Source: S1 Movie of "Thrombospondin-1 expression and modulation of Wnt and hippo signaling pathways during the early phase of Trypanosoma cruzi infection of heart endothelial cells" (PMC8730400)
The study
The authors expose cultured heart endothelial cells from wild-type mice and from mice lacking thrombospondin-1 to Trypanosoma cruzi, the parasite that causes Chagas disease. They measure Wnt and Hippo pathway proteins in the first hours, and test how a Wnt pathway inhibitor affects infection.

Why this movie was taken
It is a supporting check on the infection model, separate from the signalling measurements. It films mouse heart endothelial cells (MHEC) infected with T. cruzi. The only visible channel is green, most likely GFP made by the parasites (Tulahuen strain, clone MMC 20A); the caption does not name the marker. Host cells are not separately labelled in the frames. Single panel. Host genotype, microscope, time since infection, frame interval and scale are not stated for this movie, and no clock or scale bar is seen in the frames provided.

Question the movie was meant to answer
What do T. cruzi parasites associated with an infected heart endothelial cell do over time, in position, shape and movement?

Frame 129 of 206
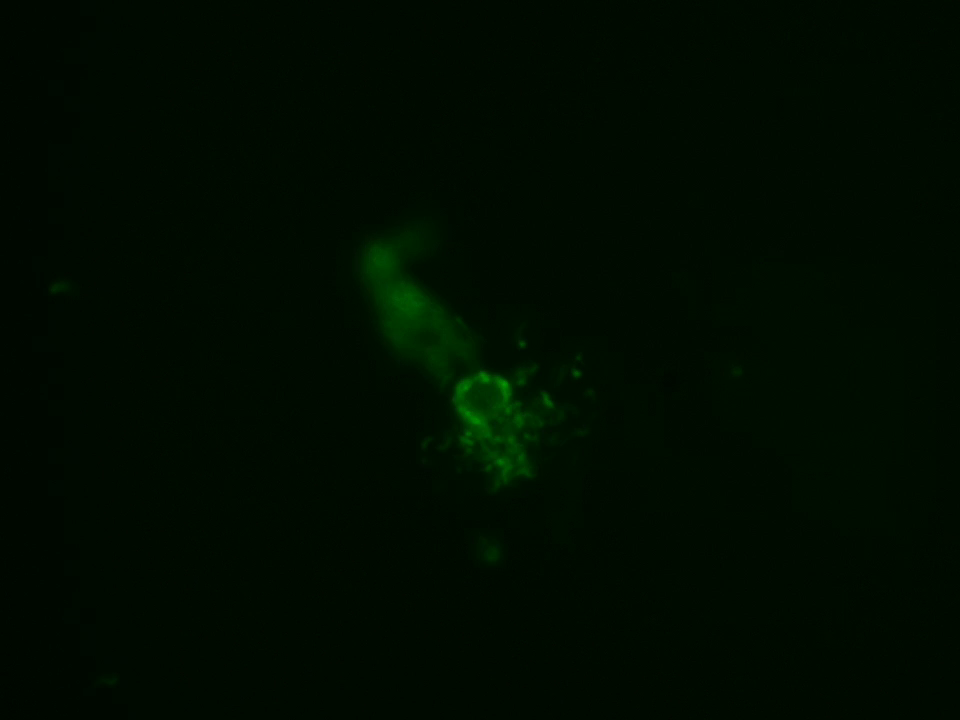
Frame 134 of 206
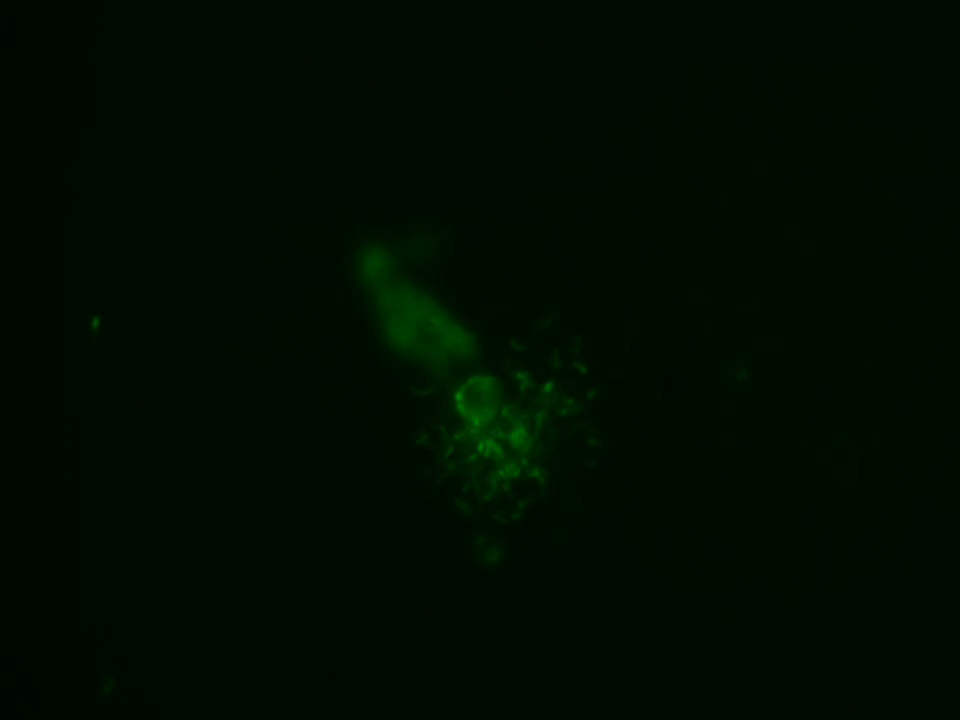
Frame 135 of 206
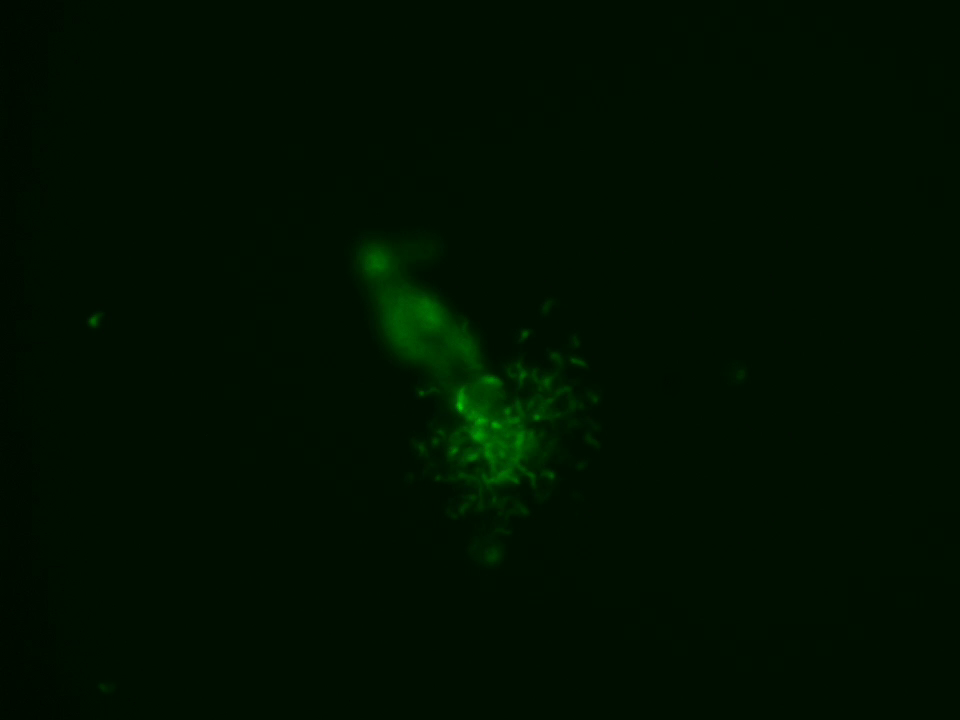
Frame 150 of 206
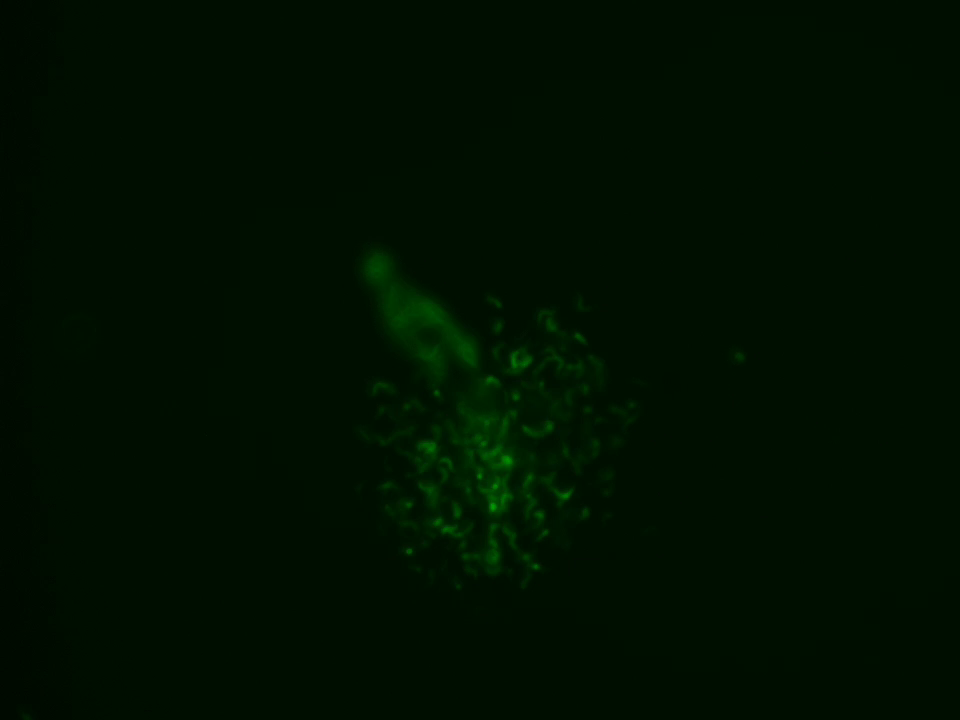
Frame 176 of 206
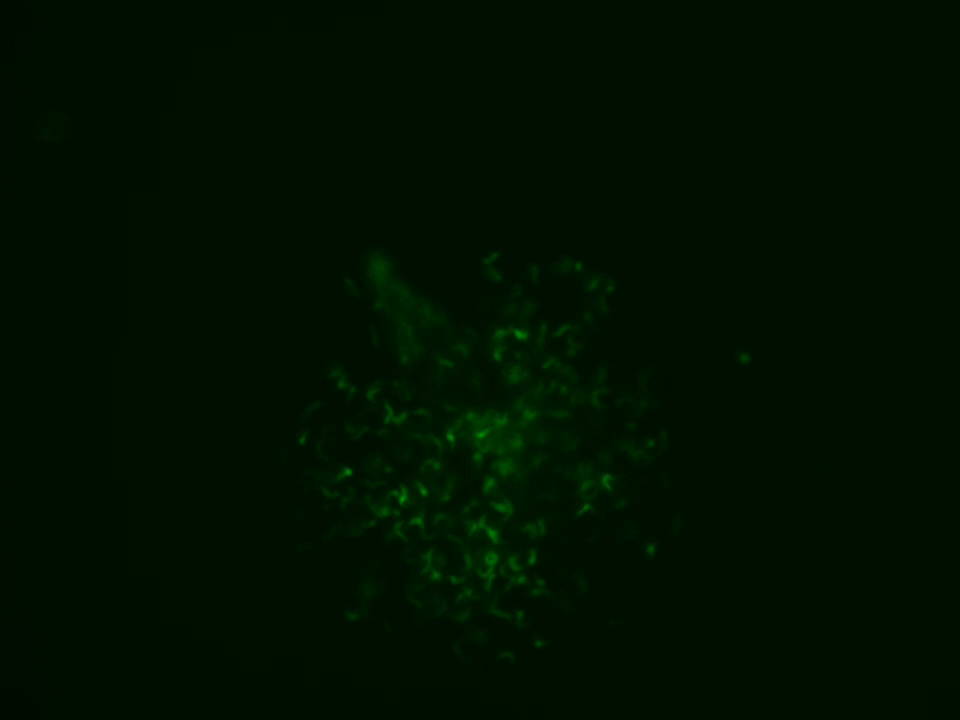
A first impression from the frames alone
Exit is a long drain through one end, not one burst. Seen: parasites spill from the rounded end by frame 123. The broad middle is still well filled at 135 to 147, reduced to strands at 159, and faint but present at 176. The far lobe, farthest from the breach, shrinks away before the middle empties. Established: T. cruzi exit is usually described as sudden lysis once motile trypomastigotes fill the cell. Inference: rupture is local and sudden, but emptying is limited by transport through the neck. The host cortex may stay partly intact, so parasites must find the exit, or a retracting cell may push them toward it. Staged release would lengthen the time a host sheds parasites.

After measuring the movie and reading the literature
Parasites leave by burst, then slow one-ended drain
In the one infected heart-vessel cell filmed, one end broke open, the broad middle lost about a third of its parasite signal within a few frames and then emptied slowly over some 50 more, and the only exit seen from the side was the broken end.

This rests on one host cell in one movie, with no membrane label, scale or frame interval. Flow through the neck, an intact cortex, upward exit and the driving force could not be tested.

Trypanosoma cruzi multiplies inside host cells and is thought to leave by sudden rupture. Here an elongated mouse heart endothelial cell, with a rounded end, neck, broad middle and thin far lobe, releases its parasites. The first reader proposed a local, sudden rupture followed by slow emptying through one end.

The sequence is there. Parasites appear outside the rounded end at frames 120-122, with a plume by 123-124. Only one lateral exit is seen: at frames 121-145 the detector finds 0 parasites outside the far lobe and apex and 0 beside the middle, against 445 detections in a control area at the breach. On the clear flank the cloud arrives later with distance from the breach.

Emptying has two phases, and the first reader missed the first. The middle loses a third of its signal in four frames, more than twice any earlier fall over that span. Apex, far lobe and round end do not fall with it, so this is not a brightness change. Then comes a slow decline: 62% left at frame 145, 35% at 158, 23% at 173, while the occupied width shrinks from 60 to 26 px. The far lobe reaches half at frame 133 and the middle at 150; the brightness-free ratio between them confirms that order, but only after frame 131.

Several measurements count against a strong reading. The middle was dimming before rupture, brightness jumps 30% at frame 135, and the smooth 'filled' look at 135-147 is defocus. The loss still far exceeds the earlier trend. The tail fits an exponential somewhat better than a constant rate, and the farthest part empties first; neither favours the neck as the bottleneck. The far lobe shrinks to a thread and the apex creeps inward, so retraction may contribute. The apex shows no clear gain as the lobe empties, so where those parasites went is unresolved. The round end might be a second cell.

The source paper reports only that parasites are released; S2 Fig and Fig 9 show no emptying sequence. Ferreira and colleagues (PMC8262949) already show local rupture and a surviving remnant, and conclude that release is rapid. What is left as new is the region-by-region emptying of one long cell. Spread of the cloud suggests seconds per frame, so the drain may last only minutes. It is a modest refinement, not evidence for prolonged shedding.

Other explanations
1) Bleaching, focus and encoding make the tail. For: earlier dimming, brightness step, two planes. Against: width shrinks from 60 to 26 px by 173, strands resolve, loss far exceeds the earlier trend, ratios free of global brightness show the fast phase and the far-lobe order. About 5% as the whole story; the rates remain uncertain by about 30%.
2) Host retraction moves parasites out. For: the far lobe shrinks to a thread like a retraction fibre; the apex edge creeps inward, about -13 px at 119 to -8 at 158 and +4 at 173. Against: that creep is small beside the roughly 65% loss from the middle by 158, and it began before rupture (-25 at frame 1). About 40% as a contributor, chiefly in the far lobe. When the lobe loses signal the apex shows no clear gain, so where its parasites went is unresolved.
3) Two cells, the round end and the long body. For: two persistent dark holes and different focal planes. Against: the middle falls in the frames when the round end breaks, and strands bridge the neck. About 15%.
4) The middle opens upward. Not testable in widefield. Against: nothing spreads beside it before the front arrives from the breach. About 10%.
5) Ordinary sudden lysis seen at short frame intervals. Interval and scale are not given. Published free speed is about 8 um/s with diffusive spread; the cloud grows about 300 px2 per frame with bodies about 18 px long, so seconds per frame is plausible and the drain may last only minutes. About 60%. It would not remove the two phases but removes any case for prolonged shedding.

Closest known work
Nearest, opened: PMC8262949, Ferreira 2021. Same: local rupture site, actin missing there but kept elsewhere, host remnant remains; they ask whether release is gradual and conclude sudden rupture with rapid release (80 events in Vero cells, also HeLa); they note packed monolayers delay dispersion. Left as new: one elongated, multi-lobed endothelial host followed by region, with a fast loss then a slow tail and the far lobe emptying before the middle; I found no such measurement in the passages read. Their videos were not viewable, so a slow tail there is not excluded.
PMC13228002 (opened by keyword): population egress timing, not emptying of one cell.
PMC8787462 (opened by keyword): trans-sialidase mutants with impaired egress; no emptying kinetics in the passages read.
PMC7522242 (opened by keyword): speed of free trypomastigotes, used for time scale only.
PMC7112235 (not opened, search result): asynchronous differentiation within single cells, which could stagger exit.

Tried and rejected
Brightness reference from the stationary dot: measured values scatter around zero (window misplaced), so no correction; ratios between host regions were used instead. Tracking the lone dot at right: failed, noise steps. Linking released parasites: nearest-neighbour steps about 6 px against 8-10 in a mirrored control, too dense for tracks; flow through the neck therefore unmeasured. Side -1 flank at the far lobe: contaminated by the lobe, replaced by the outlet test with a breach control. Fixed regions at neck and round end pick up the outside cloud after rupture, so their half-times are not used for order. Linear versus exponential fit: not decisive. My first draft's claim of a fixed apex is narrowed: it creeps inward.

